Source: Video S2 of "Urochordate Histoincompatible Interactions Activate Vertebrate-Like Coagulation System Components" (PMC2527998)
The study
The authors study rejection between genetically incompatible Botryllus colonies that touch each other, and ask whether components like those of vertebrate blood clotting take part. They use histology, electron microscopy, gene expression and treatment with the anticoagulant heparin.

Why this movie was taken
It belongs to a test of the physiological effect of high-dose heparin on the heart. Actively filtering, laboratory-bred colonies were kept in Petri dishes with 50 ml of seawater at 20°C, heparin sodium was added to the water, and beats per 10 s of the same heart were counted every five minutes. This clip shows a living colony five minutes after heparin was added at 40,000 units/L. Video S1 is the untreated comparison, showing the same heart. The caption places the heart that was counted in the center of the view. Single colour view; no stain or fluorescent marker is mentioned. The clip covers about 10 s; no clock or scale bar is printed, and magnification is not stated.

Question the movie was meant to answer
How does the heart beat in a colony exposed to a high dose of heparin, compared with the same heart untreated?

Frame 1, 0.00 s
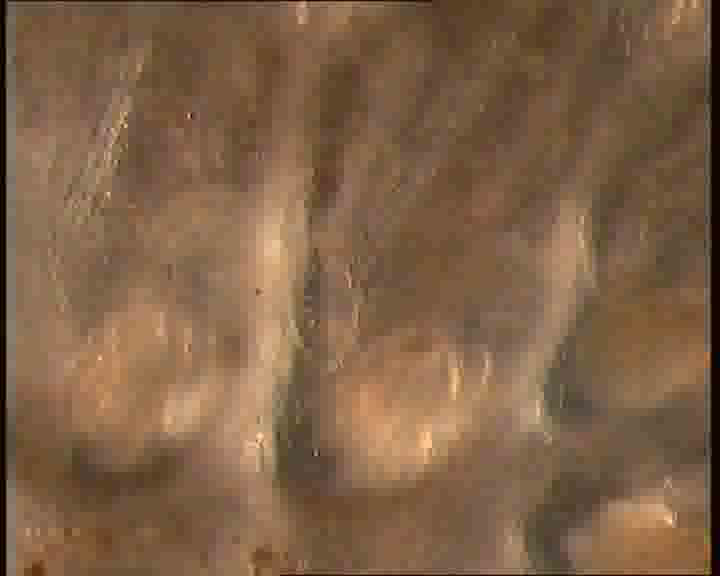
The system is a living Botryllus colony, in which genetically identical zooids lie side by side in a shared translucent tunic and are joined by one blood vessel network. Each zooid has its own heart, lying between the rear end of the endostyle and the stomach: a curved double tube of myocardium inside pericardium, whose contraction is helical and reversible (PMC2753633). In ascidians generally, a myogenic pacemaker at either end of the tube starts a wave of contraction that wrings blood along it, and the direction reverses periodically. Hearts and contractile vessel ampullae together keep hemocytes circulating through the colony.

The experiment asks whether heparin, used here to test for clotting-like components in rejection, disturbs this pump. If the heart slowed or stopped, any effect on rejection could reflect poor circulation rather than blocked coagulation.

Five minutes into the high dose, the colony keeps its ordinary layout: elongated zooid bodies lie in parallel, separated by paler bands, with rounded masses at one end that are probably stomachs or other visceral organs. The central heart should lie in the darker strip beside the middle pale band, just in front of one of these masses, but this first image is too coarse to resolve its wall or any blood cell. Rate, rhythm and direction of the wave remain open.

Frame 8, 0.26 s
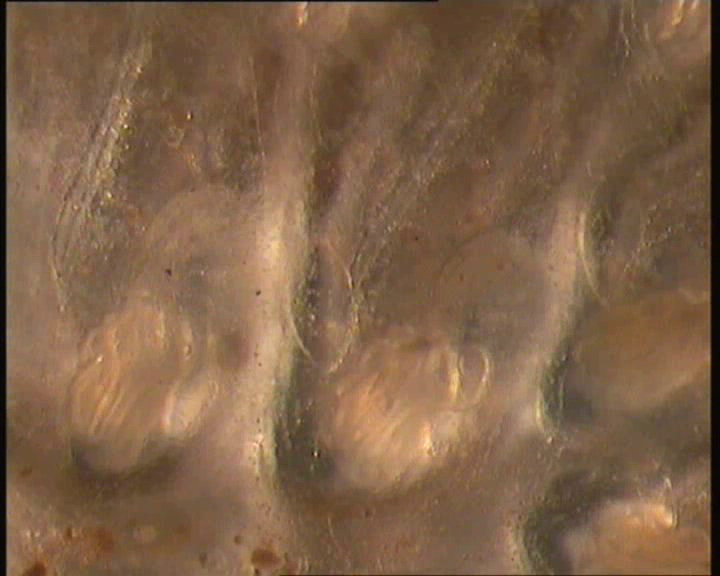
The heart shows no clear contraction over this quarter second, which may be less than one beat, so its stillness is not evidence of arrest under heparin. Most of the apparent change is the video image sharpening, and the zooids themselves hold their positions.

The clearer view does reveal anatomy. The rounded masses now show parallel ridges, which supports reading them as stomachs, since the *Botryllus* stomach wall is pleated into lengthwise folds. A small loop beside the middle stomach may be its pyloric caecum or another bend of gut. Just in front of that stomach, two fine curved edges converge into a pouch beside the pale band. This fits a thin-walled pericardium with the heart tube inside, and it lies where the counted heart should be. Its outline keeps nearly the same shape, so neither a contraction wave nor its direction can be read yet. No moving blood cells can be followed.

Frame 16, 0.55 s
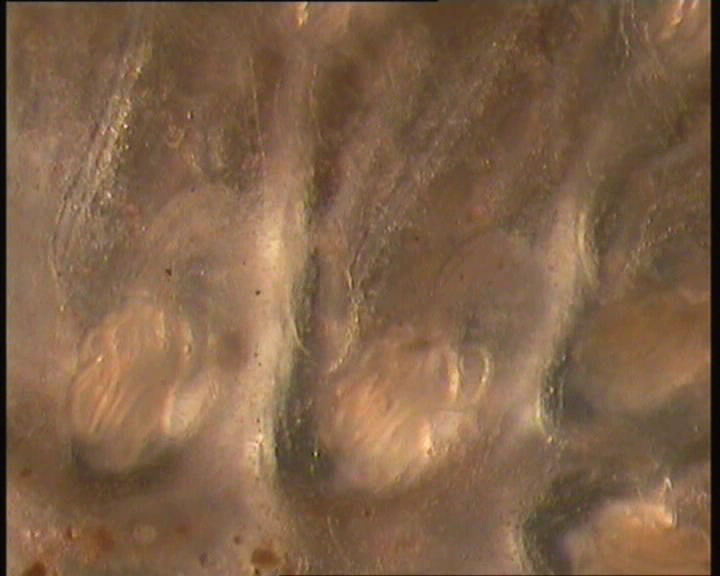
The central heart is in the relaxed part of its cycle for most of this interval, and a new contraction is probably just beginning at its stomach end as the interval closes. The smooth wall edge beside the pale band stays long throughout, as expected of a tube that is filled and not being squeezed there. The bright specks along its inner side are almost still at first, then shift and thin between about 0.44 and 0.55 s. The upper part of the far wall becomes harder to follow at the same time, so both sides of the tube are changing. The stomach folds next to it stay put, so the colony has not simply moved.

The specks could be hemocytes in the blood or granules in the moving wall; single ones cannot be followed for long. In the neighbouring zooid a similar thin edge bounds a pouch whose specks also rearrange, and the end of that edge nearest its stomach begins to blur, possibly that zooid's own heart starting a beat. Rate and wave direction cannot be read from one beginning.

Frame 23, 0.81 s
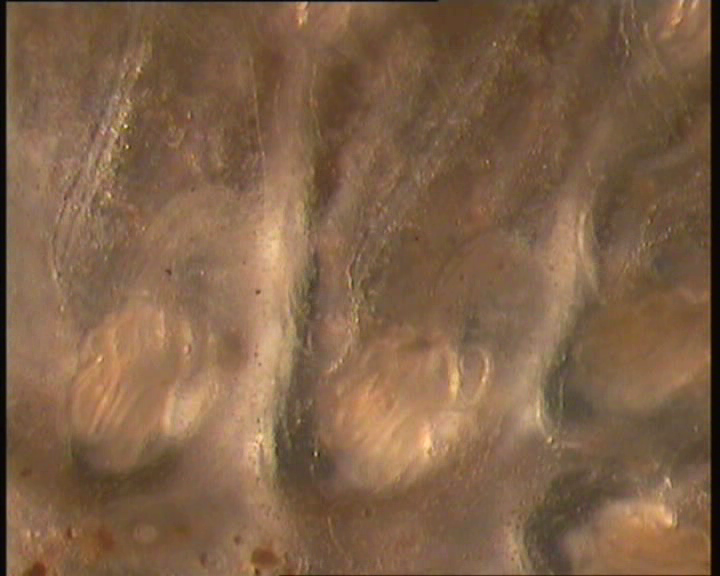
The heart is contracting: a wave has entered the tube at its stomach end and is running away from the stomach. The smooth curved edge beside the pale band fades within the first tenth of a second, when the wave arrives, and a rough margin of specks and fine oblique streaks takes its place. The streaks move up the tube one after another, away from the stomach, and the far wall brightens along with them, so both sides of the tube are narrowing together. By 0.81 s a short hook marks the edge beginning to re-form behind the wave. The stomach folds hold still, so the change is local to the heart.

The slanting streaks are probably folds in the thin myocardium as it twists. The Botryllus heart contracts in a helical way, with its muscle fibres in a dense network of transverse thin bundles (PMC2753633). A wave running from stomach toward the front of the zooid would drive blood from the viscera toward the branchial basket. In the neighbouring zooid the thin edge shortens at its stomach end at almost the same moment, which fits a beat of its own heart. One wave gives no rate.

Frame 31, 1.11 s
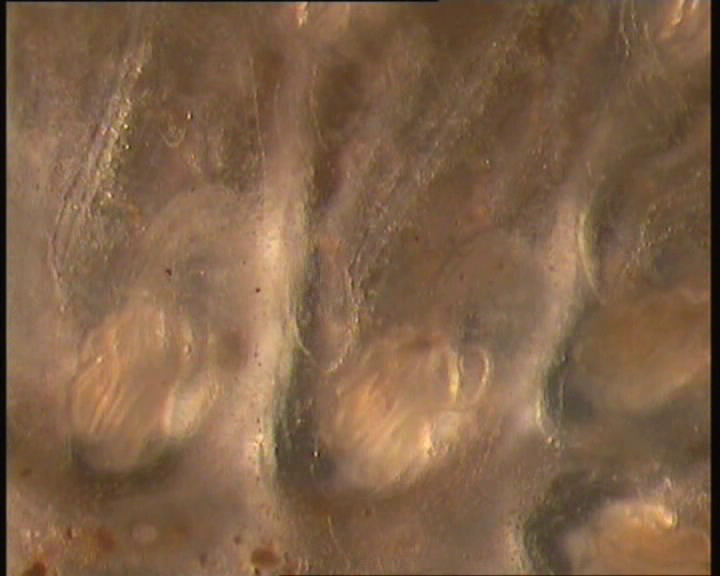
The contraction wave travels on along the central heart, and the tube re-opens behind it, beginning at the stomach end where the wave entered. The short hook there lengthens from about 0.85 s and joins into a smooth curved edge by about 1.0 s, while the streaked margin higher up is still moving away from the stomach. A bright shoulder on the far wall reaches the middle of the pouch at about 1.03 s, some 0.4 s after it passed the stomach end. So one part of the tube is refilling while another is still squeezed, as expected of a peristaltic pump, and the pericardium around it keeps its place.

Specks and wall texture inside the pouch move fastest in the direction of the wave around 1.0 s, which would fit blood being pushed ahead as well as wall being drawn along. In the neighbouring zooid the thin edge draws out again into a longer, smooth arc, supporting the idea that it is that zooid's own heart. The edge at the stomach end was lost for about 0.3 s. That is the passage of one wave, not a whole cycle, so the rate is still open.

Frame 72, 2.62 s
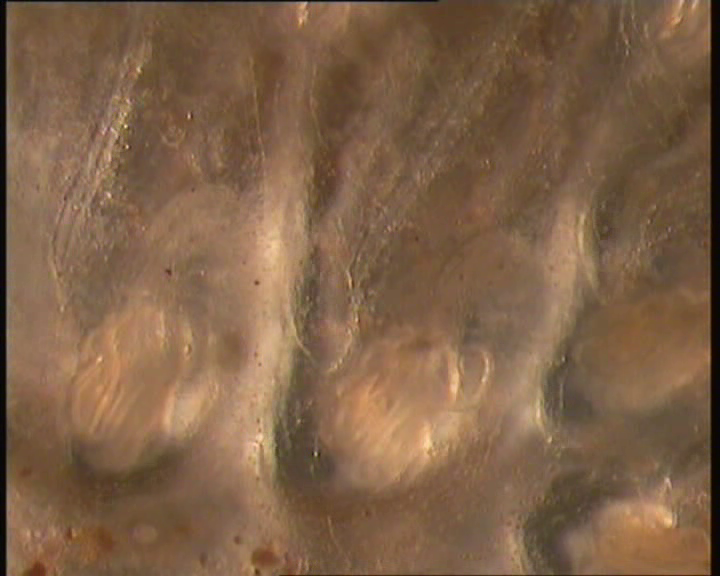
The heart repeats the same one-way beat, and a rate can now be read. A second wave enters at the stomach end at about 1.6 s, wipes out the smooth edge until about 1.9 s and passes the middle of the pouch at 2.10 s, again away from the stomach. It follows the first by about 1.07 s. At 2.62 s the edge is still long but the next wave is almost due. The heart is neither arrested nor stuck swollen or collapsed five minutes into the high dose, and the far wall brightens in turn as the wave passes.

The presumed heart next door beats too, with waves also running away from its own stomach, but faster: they pass its lower part near 0.7, 1.6 and 2.4 s, about 0.85 s apart. The two hearts began almost together and have drifted out of step, so each probably has its own pacemaker despite the shared blood. Between beats the specks against the inner wall of the central heart drift slightly back toward the stomach, while those deeper in the pouch keep creeping forward. Recoil of the wall after the wave could explain the first, continued blood flow the second.

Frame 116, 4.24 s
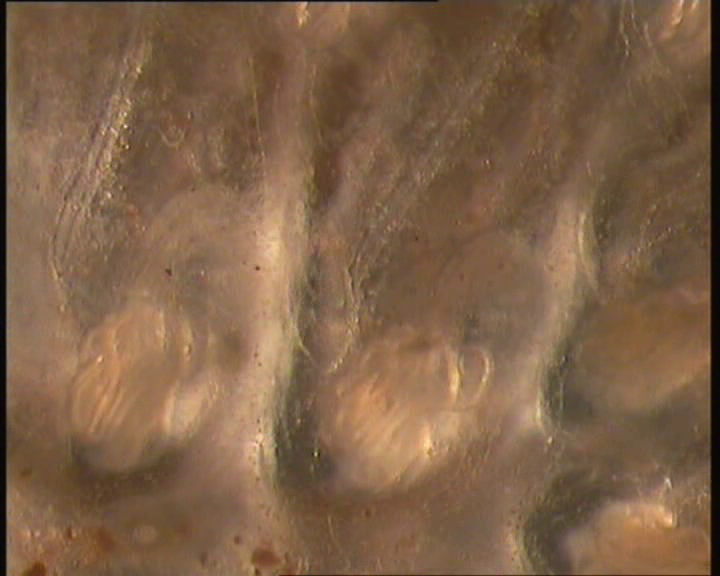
The heart keeps a very regular beat, with two more waves in this interval. The first removes the smooth edge at the stomach end from about 2.7 to 3.0 s and passes mid-pouch at 3.14 s; the second removes it from about 3.75 to 4.0 s and is at mid-pouch at about 4.2 s. Both run away from the stomach, and both follow the wave before by about 1.07 s, a rate near nine per 10 s. At 4.24 s the stomach end has re-opened while the middle of the tube is still contracted.

The edge fades over about 0.11 to 0.15 s as the wave arrives but snaps back in about 0.07 s. The quick return may be elastic recoil of the wall once the muscle lets go. The far wall brightens in sequence as each wave passes, and the stomach folds stay put.

The neighbouring heart keeps its own faster rhythm, with waves near 3.3 and 4.1 s, about 0.85 s apart. A small dark granule on the pale band beside the central heart creeps steadily past it without pulsing at each beat, so it is probably not carried by the heart's blood flow.

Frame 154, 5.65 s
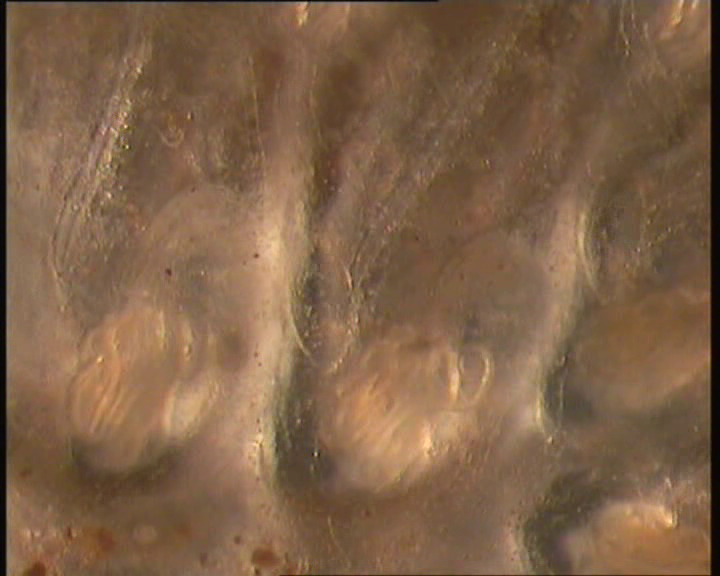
The heart repeats the same beat at the same interval, so five minutes of high-dose heparin shows no progressive failure up to this point. The wave that was at mid-pouch at 4.24 s runs out of the tube, the smooth wall edge draws out to a long curve by about 4.7 s, and rows of specks show sharply inside the pouch while it is relaxed. The next wave removes the edge from about 4.8 to 5.1 s and reaches mid-pouch at 5.31 s. By 5.65 s the edge is long and the specks have reappeared, so the tube is relaxed again near its stomach end.

This wave follows the last by about 1.07 s, as the earlier ones did, and still travels away from the stomach. It takes about 0.4 s to get from the stomach end to mid-pouch, as before, so conduction along the muscle has not changed. The specks may be hemocytes in the refilled tube or granules in its wall.

The neighbouring heart keeps its separate beat of about 0.85 s, with a wave near 5.0 s. The pouch does not swell or collapse, and the stomach folds stay in place. Blood output is not measured.

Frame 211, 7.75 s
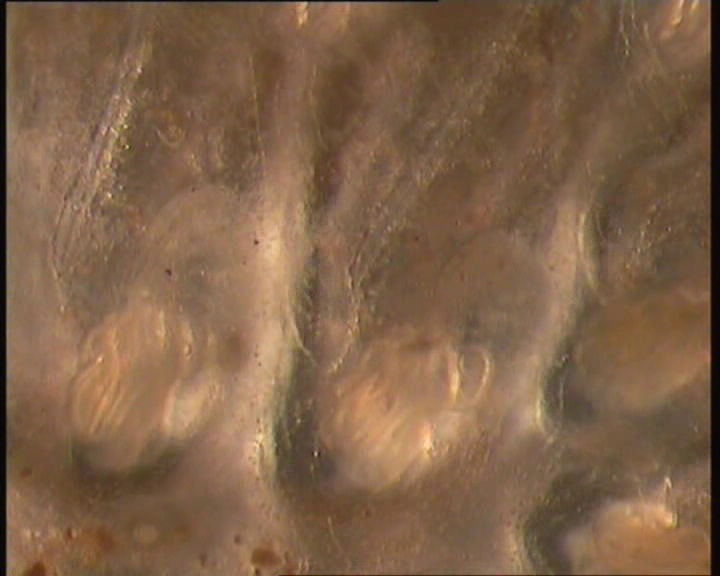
The heart is still beating in the same direction, but its rhythm has begun to slow. Two waves cross in this interval. The first removes the smooth edge at the stomach end from about 5.9 to 6.2 s, about 1.1 s after the wave before it; the second removes it from about 7.1 to 7.4 s, a gap of about 1.2 s. Each still takes about 0.4 s to travel from the stomach end to mid-pouch, so the wave itself is no slower. The delay therefore lies in starting each beat, probably at the pacemaker, rather than in conduction along the muscle.

The specks are crowded and clear between the waves, around 6.6 to 7.0 s, and give way to smooth, slanting streaks while a wave passes; they are still sparse at 7.75 s as the last wave leaves. In the relaxed gap the ones against the inner wall drift slightly back toward the stomach, which could be wall recoil or a little backflow.

The neighbouring heart does not slow with it: its waves pass near 5.8, 6.6 and 7.5 s, still about 0.85 s apart. That argues for a change in this one heart rather than in the whole colony. The pouch keeps its width and the stomach folds stay in place.

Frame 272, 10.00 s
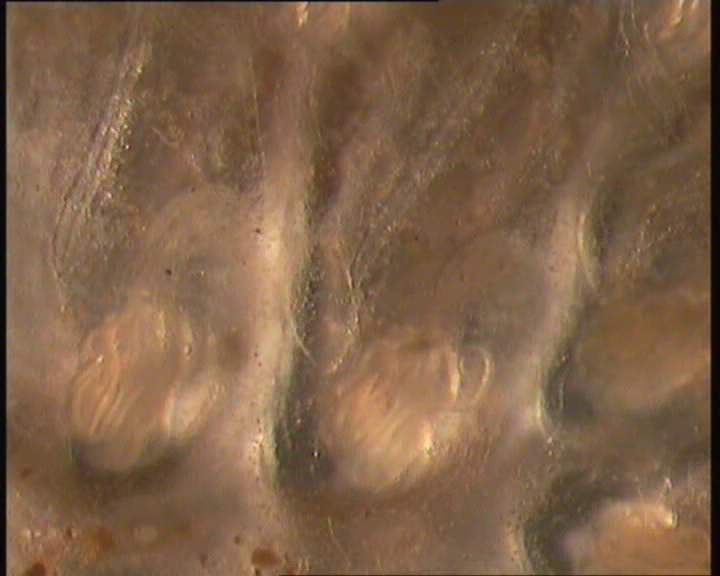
The central heart beats once more and then pauses, while the heart next door keeps beating. A wave removes the smooth edge at the stomach end from about 8.4 to 8.7 s, some 1.25 s after the one before, and passes mid-pouch at about 8.8 s at the usual speed. No further wave enters. The edge is drawn out by about 9.0 s and stays there to 10.00 s, and the pouch remains full of specks, which slow until they are almost still by 9.6 to 9.9 s. At least 1.6 s passes without a new beat, longer than any earlier gap.

The wall rests in its relaxed, filled form and the last wave was as fast as the others, so this looks like a missing pacemaker signal rather than weak muscle. The neighbouring heart goes on with waves near 8.3, 9.1 and 9.9 s, so the colony as a whole has not stopped. A pause before the heart reverses is a plausible normal cause, since tunicate hearts change direction periodically (PMC5160921). An effect of heparin cannot be excluded, and the clip ends before beating either resumes or reverses.

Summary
A *Botryllus* colony's zooids share one blood system, and each zooid has its own tubular heart. The central heart lies in a thin-walled pouch beside the stomach and beats by travelling, probably helical, contractions. Eight waves enter at its stomach end, near 0.55, 1.6, 2.7, 3.8, 4.8, 5.9, 7.1 and 8.4 s, and all run away from the stomach. Each wipes out the smooth wall edge at that end for about 0.3 s, reaches mid-pouch about 0.4 s later and takes about 1 s to run the visible tube.

Intervals stay near 1.07 s until about 6 s, then lengthen to about 1.2 and 1.25 s. After 8.4 s no further wave crosses before the clip ends. The neighbouring heart beats throughout, about every 0.85 s, including during this pause. The stomachs stay still and the pouch neither swells nor collapses.

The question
Five minutes into high-dose heparin, the heart beats by coordinated, one-way waves, eight in this 10 s clip. In the untreated clip (Video S1) the same heart beats about every 0.66 s, 15 in 10 s. So the treated heart is slower: about 40% slower in its regular stretch, and nearly half the count with the pause included. The neighbouring heart is slower too, about 0.85 s against 0.64 s per beat. Pumping is not abolished.

The comparison does not prove that heparin caused the slowing. It rests on one pair of short clips, and the two differ in another way: the untreated waves run toward the stomach, the treated ones away from it. Periodic reversal is normal in tunicates (PMC5160921), and whether rate differs with direction in *Botryllus* is not shown here. Repeated counts over several reversals, with and without heparin, are needed. Blood output was not measured.

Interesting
1. The beat slows late and then pauses, while the time a wave takes from the stomach end to mid-pouch stays near 0.4 s. This suggests a slowing pacemaker rather than slower conduction or weak muscle. Because the neighbouring heart keeps its rhythm, the pause is local to one heart; it may be the lead-up to a normal reversal, though heparin is an alternative. I am confident of the slowing, unsure of the cause. A longer recording would show whether waves resume from the opposite end.

2. Between most waves, fine specks against the inner wall drift slightly back toward the stomach, while those deeper in the pouch keep creeping forward; all become nearly still in the final pause. The first may be wall granules recoiling, the second hemocytes carried on by the blood. Confidence in the cause is low. High-speed imaging with labelled hemocytes would separate wall from blood.

3. The two hearts start almost in step and drift apart because one beats every 0.85 s and the other every 1.07 s, so their pacemakers appear independent despite shared blood. Yet both pump away from their stomachs here, and both pump toward them in the untreated clip. Whether direction is coordinated between zooids could be tested by recording several hearts together through many reversals.

